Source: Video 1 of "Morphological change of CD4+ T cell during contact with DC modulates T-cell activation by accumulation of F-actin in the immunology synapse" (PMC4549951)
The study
The authors use live confocal imaging to follow the shape of mouse CD4+ T cells when they meet dendritic cells presenting their antigen, and ask how shape relates to T-cell activation. The T cells are primary OT-II cells from spleen; the dendritic cells are the mouse line DC2.4, matured with IFN-gamma and LPS and pulsed with OVA(323-339) peptide.

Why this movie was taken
It is one of two example recordings of single T cells with dendritic cells; no inhibitor is mentioned for it. Left panel: apparently bright field, which the authors use to judge cell outline and edge-to-middle contrast. Right panel: fluorescence of the same field. Red is the T-cell receptor, labelled on the T cell with a non-blocking H57 Fab-Alexa Fluor 647; green is ICAM-1-EGFP, expressed by the dendritic cell. The printed clock runs from 00:00:00 to 00:16:00, read here as h:min:s (16 min). Scale bar 2 µm, as stated in the caption.

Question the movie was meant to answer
What happens, if anything, to the T cell's shape and to the distribution of the two labels over time when it is near a dendritic cell?

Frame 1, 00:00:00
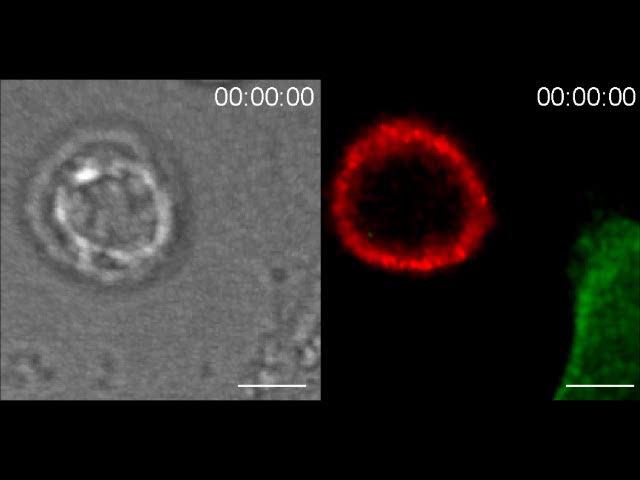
A CD4+ OT-II T cell sits close to a dendritic cell but does not yet touch it in this optical plane. Its T-cell receptor (TCR) recognises OVA(323-339) held in MHC class II on the dendritic cell, and its integrin LFA-1 binds the dendritic cell's ICAM-1. In other T cell-dendritic cell pairs, a productive contact triggers calcium and actin signalling, flattens the T cell against its partner, and draws TCR and ICAM-1 into the interface, the immunological synapse. The movie can test whether this T cell makes contact, changes shape and redistributes either label.

For now the T cell looks unengaged. It is nearly round, about 4-5 µm across by the stated scale bar (small for a mouse T cell, so absolute sizes may be underestimated), with a sharp edge in bright field. TCR follows the whole surface as a slightly grainy ring with no dominant cap, while the interior stays dark, as expected for a Fab bound at the surface around a cell largely filled by nucleus. The dendritic cell carries ICAM-1 broadly, with no patch facing the T cell, and a gap of roughly 2 µm separates the two. The T cell bulges slightly on the side toward the dendritic cell; this could be an early protrusion or ordinary membrane ruffling, and one frame cannot tell which.

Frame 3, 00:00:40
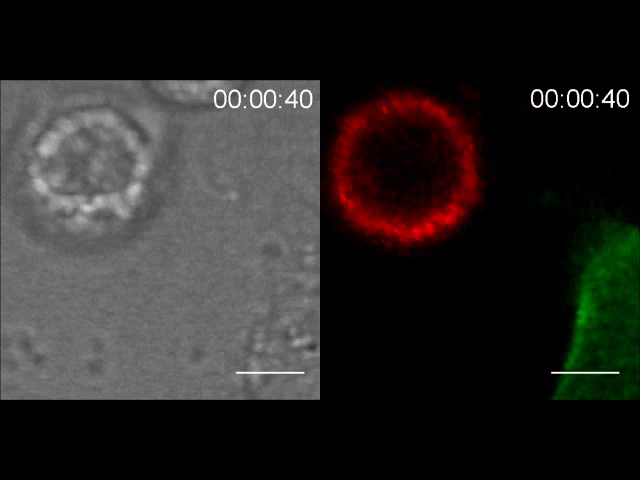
The T cell has not engaged the dendritic cell over these 40 s. Its small bulge toward the partner has withdrawn and its outline is rounder, so the bulge was probably a passing ruffle of the cortical actin rather than a protrusion committed to contact. The cell has also shifted slightly away, leaving a wider gap; without adhesion it can move freely, although stage drift contributes.

TCR still encircles the cell. The ring is dimmer over the far side and relatively brighter on the lower side, roughly toward the dendritic cell. This asymmetry is too modest and diffuse to call a cap, and a small change of focus or membrane folding could produce it.

A faint ICAM-1 signal now lies between the cells, matching a thin curved structure in bright field. It may be a fine dendritic process probing toward the T cell, or a shed membrane fragment. The dendritic cell otherwise holds its shape, with no ICAM-1 patch facing the T cell.

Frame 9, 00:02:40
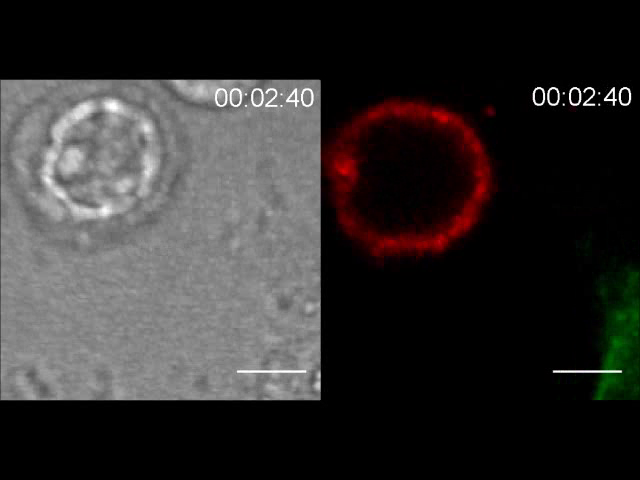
The T cell makes a brief approach to the dendritic cell, then backs off without visible contact. By 00:01:20 it has moved about 1 µm closer, with a broad bulge on its far side that widens by 00:02:00. A blunt front and trailing bulge suggest transient polarisation, the bulge perhaps a rudimentary uropod. By 00:02:40 the cell is rounder and farther away, so the polarity was not stabilised; adhesion through LFA-1 and ICAM-1 probably never formed. The whole field also drifts, but that alone cannot explain these shape changes.

TCR stays denser along the side facing the dendritic cell during the approach, then becomes more even. A small TCR-rich spot remains on the far side, where the bulge was; folded membrane or receptor just beneath the surface could explain it, and its position argues against a synapse.

The dendritic cell's edge has pulled back slightly and its ICAM-1 looks dimmer, which may be a focus change. The possible fine process has not led to contact.

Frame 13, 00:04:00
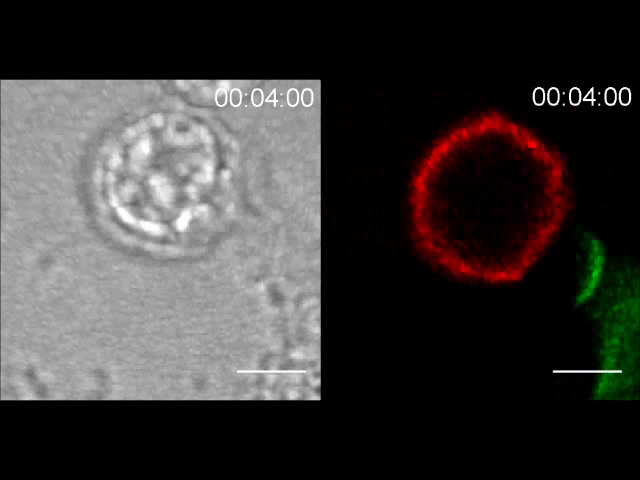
The T cell and dendritic cell now appear to be starting an encounter. The T cell stays nearly round until 00:03:20, then moves about 2 µm toward its partner within 40 s while fixed debris barely shifts, so this is not stage drift. Its TCR outline straightens on the side facing the dendritic cell, and that edge becomes less distinct in bright field, suggesting local actin remodelling.

The dendritic cell's faint ICAM-1 signal at 00:03:20 becomes a bright crescent about 2 µm long, concave toward the T cell. This favours a membrane process over the shed fragment considered earlier. ICAM-1 may be gathering there through LFA-1 binding, although folded membrane or a process entering focus could look the same.

TCR remains around the whole cell without a cap, and its far-side spot has gone, consistent with a passing fold. A narrow gap still separates TCR from ICAM-1, so any contact is probably out of plane or through a thin, TCR-poor protrusion; a synapse is not established.

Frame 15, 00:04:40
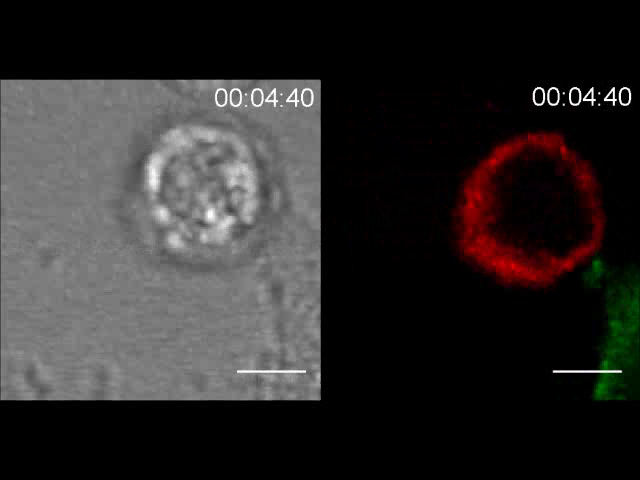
The T cell has now reached the dendritic cell, making the first plausible contact in this plane. It advances just over 1 µm while fixed debris stays in place, and its lower edge, on the dendritic cell's side, meets a small ICAM-1 patch. LFA-1 binding to ICAM-1 could now tether the cells, but touching labels do not prove adhesion.

The dendritic cell's ICAM-1 crescent has been lost, leaving only that dimmer patch. The process probably retracted, was pushed aside by the T cell or left the focal plane; this weakens the earlier suggestion that ICAM-1 was accumulating there.

TCR is not gathering at the contact. Its band stays thin there and becomes broad and diffuse over the side away from the dendritic cell. Membrane may be folding at the rear as the T cell moves, or its surface may be tilted through the optical section; bright-field contrast also changes, so focus matters. The cell remains compact, with no flattened interface or mature synapse.

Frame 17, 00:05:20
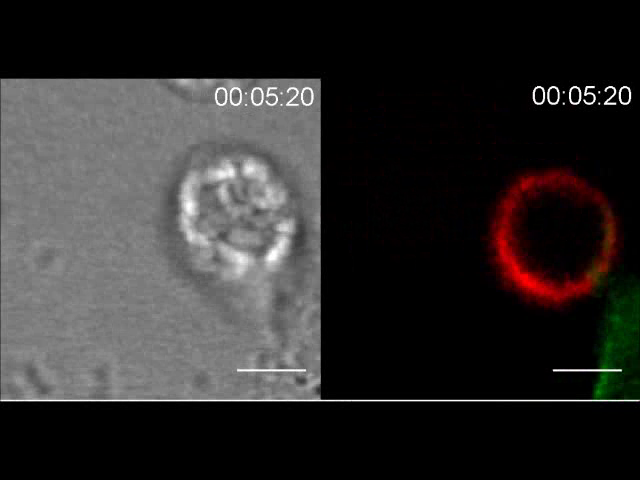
The T cell has moved from touching the dendritic cell to a broader contact. It shifts another 1 µm or so toward its partner while fixed debris stays put, and ICAM-1 now overlaps its TCR at the contact and in a thin arc up the adjoining flank. A fine dendritic process probably lies along the T cell, which would let LFA-1 bind ICAM-1 over a larger area. At this resolution the overlap shows only closeness, not binding or ICAM-1 transfer.

In bright field, a smooth, tapering extension now bridges the T cell's lower edge and the dendritic cell. It carries little of either label in this plane, so it could be a thin actin-rich T-cell protrusion or a dendritic veil.

TCR has condensed from the broad, diffuse band into a sharper, smaller ring, suggesting that folded membrane was smoothed or the section changed height. TCR is densest beside the contact and away from the ICAM-1 arc, and the T cell remains round: probable adhesion, but no mature synapse.

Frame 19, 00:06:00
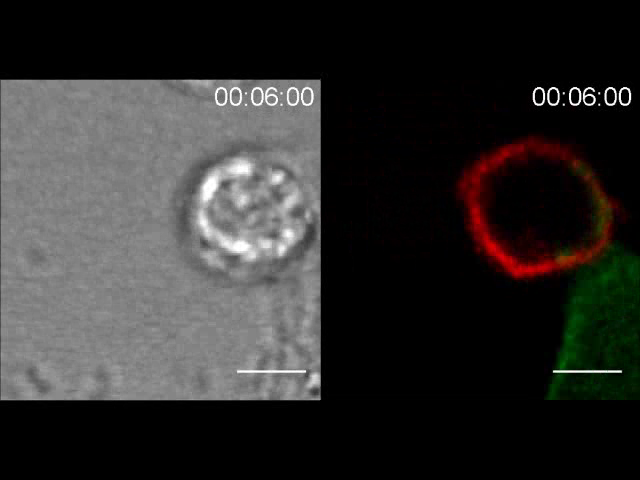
The T cell and dendritic cell are widening their contact, and the T cell is probably beginning to deform against its partner. Its TCR outline lengthens by about 0.8 µm, and its lower side straightens over 2-3 µm, ending in a blunt corner beside the dendritic cell's edge. Actin remodelling and LFA-1 adhesion could spread the membrane this way. However, bright field still shows a compact, round cell, and both labelled cells are offset together by roughly 1 µm from it. The dendritic cell's apparent advance is therefore probably a field shift between the two images, and a change of plane may contribute to the corner.

ICAM-1 remains on the T cell's flank and reaches higher, with a separate small patch on the flattened side. Because it stays with the T cell as the TCR outline shifts, it is probably attached, as a wrapping dendritic process or captured dendritic membrane.

The tapering bridge has gone, so it was transient or has left focus. TCR shows no central cluster at the contact and remains denser beside it: closer engagement, but not a mature synapse.

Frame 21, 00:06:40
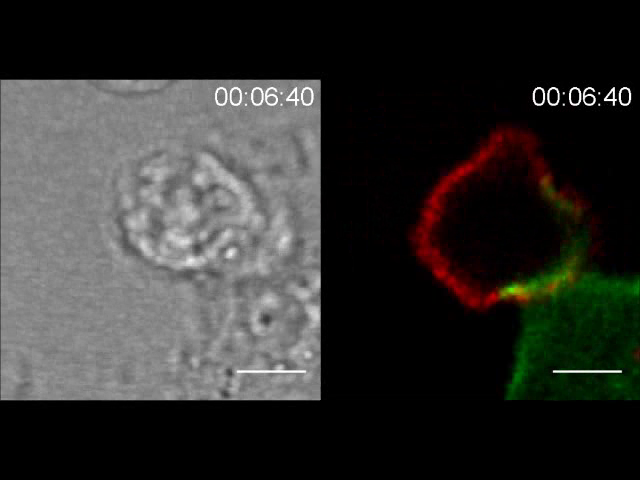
The T cell now changes shape abruptly against the dendritic cell, which suggests the contact has become an active response. Within 40 s its rounded TCR outline turns angular, gaining over 1 µm in length and drawing out a blunt point away from the main contact. In bright field its crisp, bright rim gives way to a flatter, low-contrast outline. Loosening of cortical tension and new actin-driven spreading probably underlie this; the focus has shifted too, but that alone would not explain the altered TCR contour. Both cells shift together, mostly field drift.

ICAM-1 forms a bright band along about 2.5 µm of the interface, with another strip in an indentation of the T cell's flank. LFA-1 binding could trap ICAM-1 there, although stacked dendritic membrane would also brighten it. TCR shows small spots beside the ICAM-1 band but stays strong on the free surface, without a central cluster. This supports an early synapse; TCR triggering itself is not shown.

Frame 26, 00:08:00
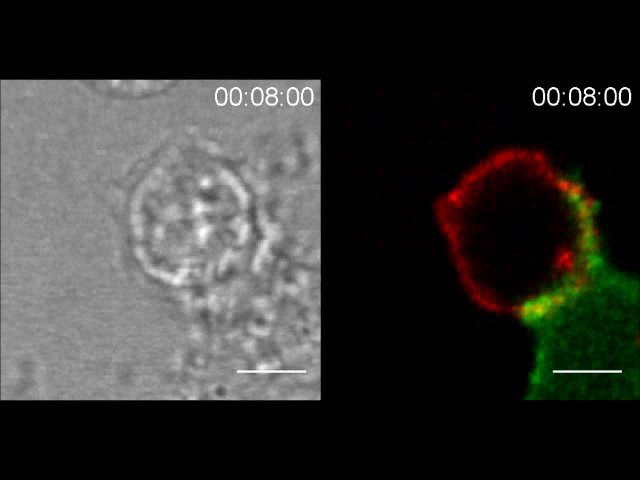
The T cell is consolidating its contact, and TCR now appears to be drawn inward beside it. By 00:07:20 a diffuse TCR patch lies just inside the interface; by 00:08:00 it is a compact spot about 0.7 µm from the ICAM-1 band and nearer the flank. Because the Fab labels surface receptors, this could be endocytosed TCR, perhaps after engagement with peptide-MHC, though an infolded membrane seen in section would look the same.

The dendritic cell's separate ICAM-1 strips have joined into a cup 4-5 µm long, continuous with its body. A wrapping process is now more likely than captured membrane. TCR overlaps more of this cup as small clusters, but still without a dominant central one.

The T cell retracts its blunt point and becomes more compact, with a new small TCR-rich corner on its free side. Its bright-field rim has returned, so the loss of contrast at 00:06:40 was not sustained flattening and owed more to focus or a passing deformation than I suggested.

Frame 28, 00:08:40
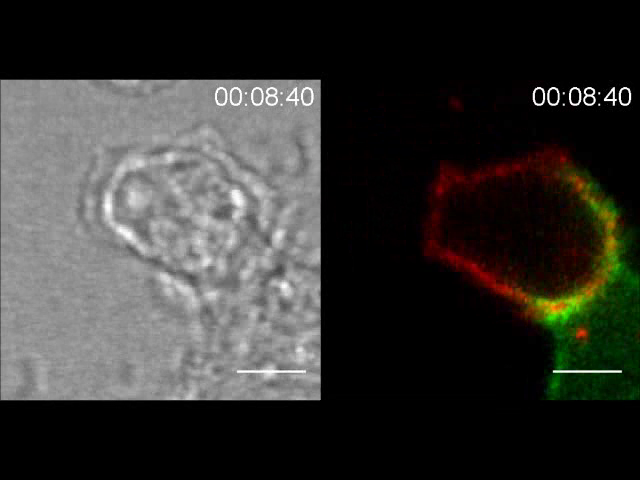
The T cell now polarises along the axis toward the dendritic cell. Its compact outline lengthens from about 4.7 to 5.5 µm, with a broad rounded face against the partner and a narrower, blunt free end. Bright field shows the same pear shape, and its rim is lost where the cells meet, so this is real deformation. Actin spreading at the contact with cortical contraction behind is probable; the dendritic cell's edge also shifts about 0.5 µm away and may pull on an adherent T cell.

ICAM-1 now forms a smoother cup about 6 µm long, and TCR follows it more continuously, brightest at its lower end. The free surface is dimmer, suggesting relative TCR enrichment at the contact, although focus may contribute.

The TCR spot inside the interface has gone, making a passing infolding as likely as endocytosis. Another spot lies about 0.7 µm inside the dendritic cell's outline: transferred T-cell membrane, a protrusion or older debris could explain it, and it cannot be traced to the first.

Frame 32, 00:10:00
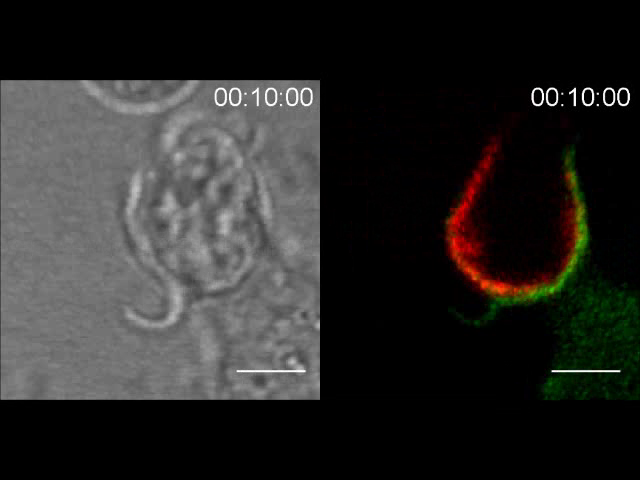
The T cell reorganises its long axis while staying engaged, so the pear shape of 00:08:40 was not a settled polarity. By 00:09:20 its blunt free end has pulled in and the cell is rounder; by 00:10:00 it tapers along the dendritic cell's flank instead. Cortical contraction with renewed actin spreading would do this, though a clear focal shift also alters the section and may explain why TCR is missing at the narrow end.

TCR strengthens on the flank away from the dendritic body and at the lower edge of the ICAM-1 cup, which weakens my suggestion of enrichment across the contact. A faint ICAM-1 line, absent there at 00:09:20, now runs just outside TCR on this second flank. In bright field the edge stands off from the granular cell body as a thin sheet, so a T-cell lamella, a dendritic veil or both could form it, and the dendritic cell may be starting to wrap this side too.

The dendritic cell's main ICAM-1 signal thins to a crisp arc about 6 µm long, largely outside TCR, as expected for two apposed membranes. A faint ICAM-1 hook continues from it, matching a curled ridge in bright field: probably the loose edge of a dendritic veil. A dark gap now separates much of the arc from the dendritic body, so captured membrane remains possible.

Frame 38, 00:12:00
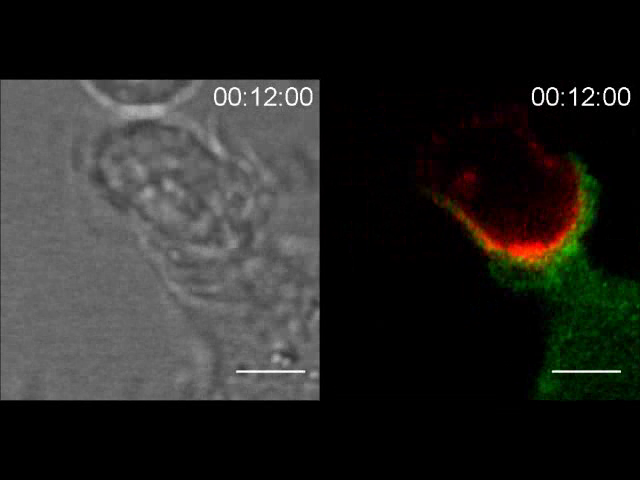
The T cell now stretches away from the dendritic cell while staying anchored to it, and TCR concentrates at the anchor. Until 00:11:20 it rounds up again; within the next 40 s it elongates obliquely to about 6 µm. Its base shifts about 1 µm away, well beyond field drift, and bright field shows a dark, low-contrast body with fine ridges trailing to the dendritic cell. Actin-driven crawling against LFA-1 adhesion would strain the contact this way.

TCR forms a bright crescent about 2 µm long at the base while the free surface dims, the strongest sign yet of enrichment at the contact, although tilt or stacked membrane could contribute. A TCR spot near the interface at 00:10:40 soon goes; an inner patch by the opposite flank lasts longer and may be internalised receptor or a fold.

The dendritic cell first cups the T cell from both sides. At 00:10:40-00:11:20 ICAM-1 lines the second flank as well, just outside TCR, making a U roughly 9 µm long, and the hook folds back into the contact. By 00:12:00 the U has shortened and opened with the stretching cell, and it broadens and rejoins the dendritic body. This favours a wrapping veil over captured membrane.

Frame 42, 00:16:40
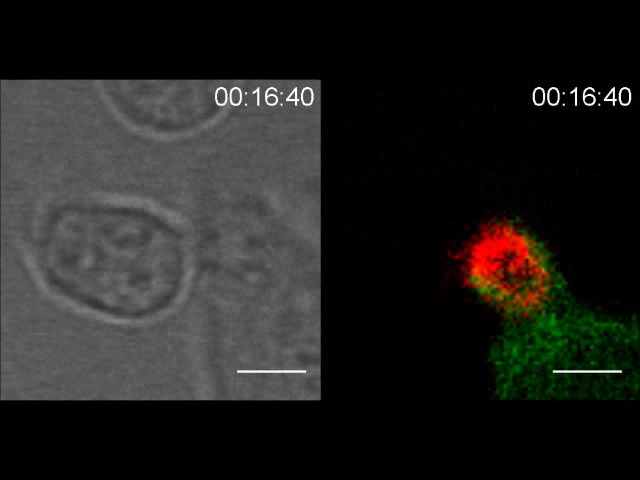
The T cell stays anchored to the dendritic cell while its free end swings sideways and stretches. By 00:12:40 it is about 6 µm long, with an indented upper side. Continued actin-driven crawling against LFA-1 adhesion is probable, but the neighbouring round cell may also press in the notch. TCR remains dense along the ICAM-1 arc and sparse at the free end, so the enrichment persists through the shape change. An inner TCR spot now lies about 1 µm from the nearest membrane in this plane, which favours internalised receptor over a fold.

After an unseen 4 min, at 00:16:40, bright field shows a smooth, crisp-edged, more compact cell, so the elongation was not maintained. TCR forms a bright ring about 2.5 µm across, edged by ICAM-1, at the T cell's dendritic-cell side. Receptor may have concentrated there, but the noisier signal and mismatch with the bright-field outline suggest different planes. A tilted contact or glancing section could mimic a central cluster, so a mature synapse remains unproven.

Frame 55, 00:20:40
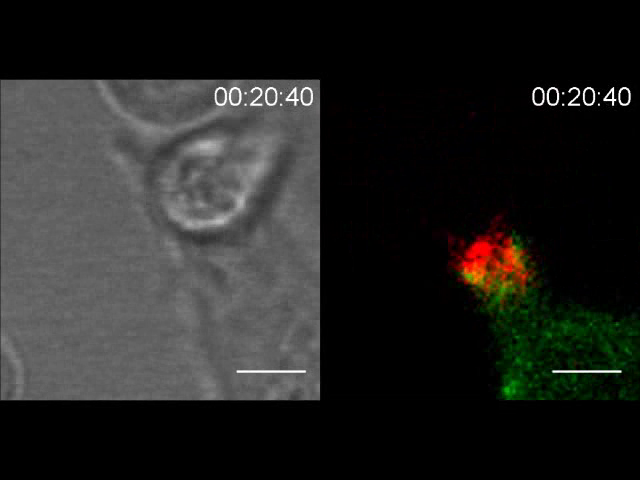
The T cell's TCR-rich region stays fixed to the dendritic cell while the cell body seen in bright field swings past it. The body lies mostly to one side at 00:17:20, then moves 3-4 µm toward the neighbouring round cell by 00:20:40, rounding and then tapering, while the TCR patch shifts by only about 0.5 µm. Cortical actin probably moves the body against a persistent adhesion through LFA-1 and ICAM-1.

The TCR ring fills in by 00:18:40 and contracts to about 2 µm, with its densest spot on the side away from the dendritic body and ICAM-1 overlapping the other edges. Its persistence makes a chance glancing section less likely, and receptor may have gathered centrally, but a folded contact seen in a different plane could look the same.

The displaced body shows no TCR outline, so the patch could also be T-cell membrane left on the dendritic cell. Thin TCR strands toward the body favour a remaining tether, without proving one.

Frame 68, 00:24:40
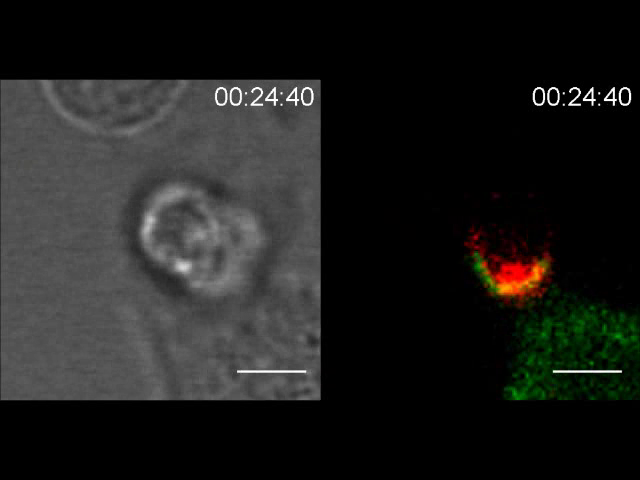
The T cell returns to its anchor, and the anchored TCR now forms a cup on the side facing the dendritic cell. At 00:21:20 its body is stretched against the neighbouring round cell, with fine ridges leading back toward the TCR patch. It rounds by 00:22:00, moves back, and by 00:24:00 has come away from the neighbour. At 00:22:00 a TCR spot stands apart from the patch where the body's edge meets it, as a strand under tension could leave. Contraction along a surviving tether probably pulled the body in.

The body again sits over the patch, but faint TCR bounds only a cup about 2.5 µm wide, narrower than the body's 3.5-4 µm, and no TCR outline follows the body itself. The cup is therefore a knob held by the dendritic cell. The body's repeated contact with it favours a tether, but severed T-cell membrane remains possible.

As the body settles, TCR condenses from an irregular patch into a dense spot about 1.2 µm wide at the cup's base, while ICAM-1 sharpens into an arc along its outer edge. This is the best evidence yet for central receptor gathering, but ICAM-1 still overlaps the base, so separate synaptic zones are not shown, and some TCR may be internalised.

The ICAM-1 neck to the dendritic body has faded, so the arc is either linked out of plane or captured. The T cell's bilobed body shows that it is still deforming.

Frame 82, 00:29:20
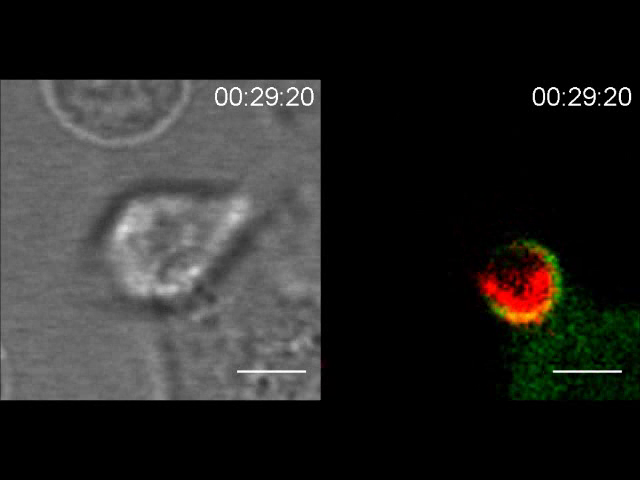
The T cell holds its TCR-rich contact in place while ICAM-1 briefly closes around it. From the cup at 00:24:40, ICAM-1 extends up both sides. By 00:26:40 it rings a TCR disc about 2.2 µm across, and the arrangement persists to 00:28:00 with TCR densest off-centre. This is the clearest separation of the labels yet, resembling the TCR centre and ICAM-1 periphery of mature synapses elsewhere, although synapses with dendritic cells often have several centres instead (PMC8366227). A T-cell knob wrapped by dendritic membrane, cut across, would look the same, and TCR in the disc could be partly internal.

By 00:28:40 the ring opens on the side away from the dendritic body. TCR then spreads into a thick crescent, with ICAM-1 outside it and still overlapping at its base, so a stable bull's-eye was not maintained.

The T-cell body keeps deforming, with a fine projection toward the round neighbour, then an angular outline, and now a teardrop with a pointed end. The patch moves little beyond field drift, so cortical actin probably remodels the body around a firm anchor.

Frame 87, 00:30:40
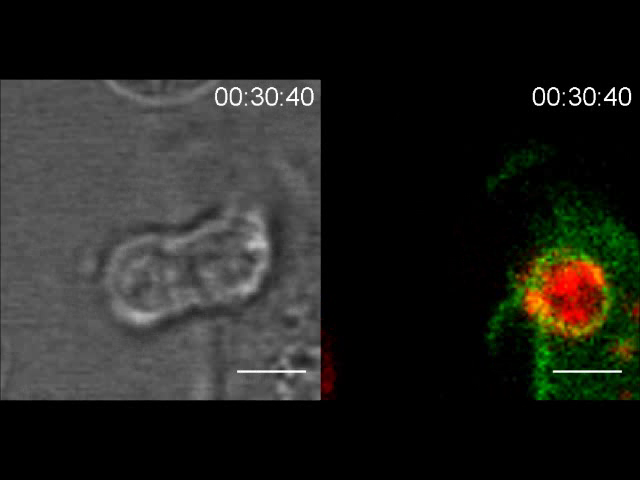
The T cell rounds up and then stretches into two lobes, beside a TCR patch that stays with the dendritic cell. By 00:30:00 its pointed end has retracted, probably through cortical contraction, and TCR fills much of the patch, with ICAM-1 as an arc on the dendritic side. By 00:30:40 bright field shows a cell about 4.7 µm long with a waist. One lobe lies partly over the TCR patch; the other, almost TCR-free in this plane, extends away. The patch shifts about 1.2 µm, along with the dendritic ridge and the round neighbour, so this is mostly field drift and the anchor has held.

ICAM-1 again rings a TCR-rich disc about 2.3 µm across, now surrounded by dendritic ICAM-1. A focus change contributes, but this setting favours a T-cell knob embedded in the dendritic cell and weakens my suggestion of captured ICAM-1. It could still resemble a bull's-eye without being one. TCR and ICAM-1 overlap in a patch beside the ring, perhaps folded contact at the knob's neck. Small mixed spots in the dendritic cell may be transferred membrane or older debris.

A second TCR-labelled cell appears at the edge of the field, its membrane clearly visible, while the two-lobed body shows no such outline. Its surface receptor is depleted or lies out of this plane.

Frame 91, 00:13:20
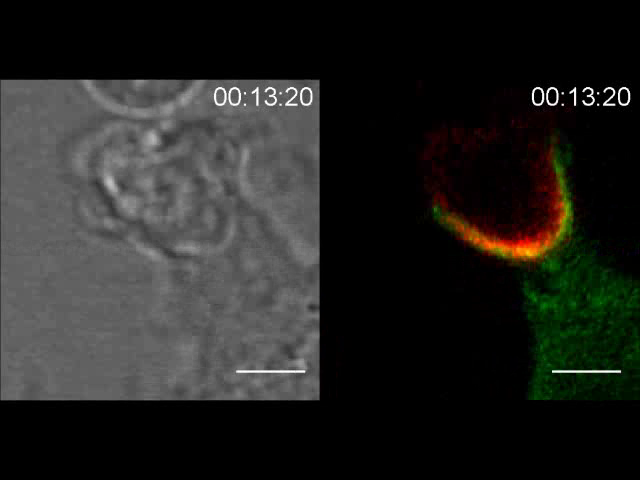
The T cell ends the later sequence still anchored and almost pinched in two. By 00:31:20 a deep cleft separates two rounded lobes, each 2-3 µm across, probably through cortical contraction at the waist. Its TCR disc stays within an ICAM-1 rim, so the contact outlasts the deformation.

The clock then jumps back, so 00:13:20 belongs in the gap I called unseen after 00:12:40 and is not a reversal of the disc. Here TCR lines a broad cup about 6.5 µm long, densest over 2-2.5 µm at its base, while the free surface is nearly bare. ICAM-1 follows the cup, mostly just outside TCR along one flank, and a faint neck still reaches the dendritic body. This supports enrichment along a wrapped contact before any compact ring or disc appears.

The inner TCR spot of 00:12:40 is gone, which weakens my preference for internalised receptor. Bright-field ridges around the low-contrast cell body suggest active ruffling, though focus may contribute.

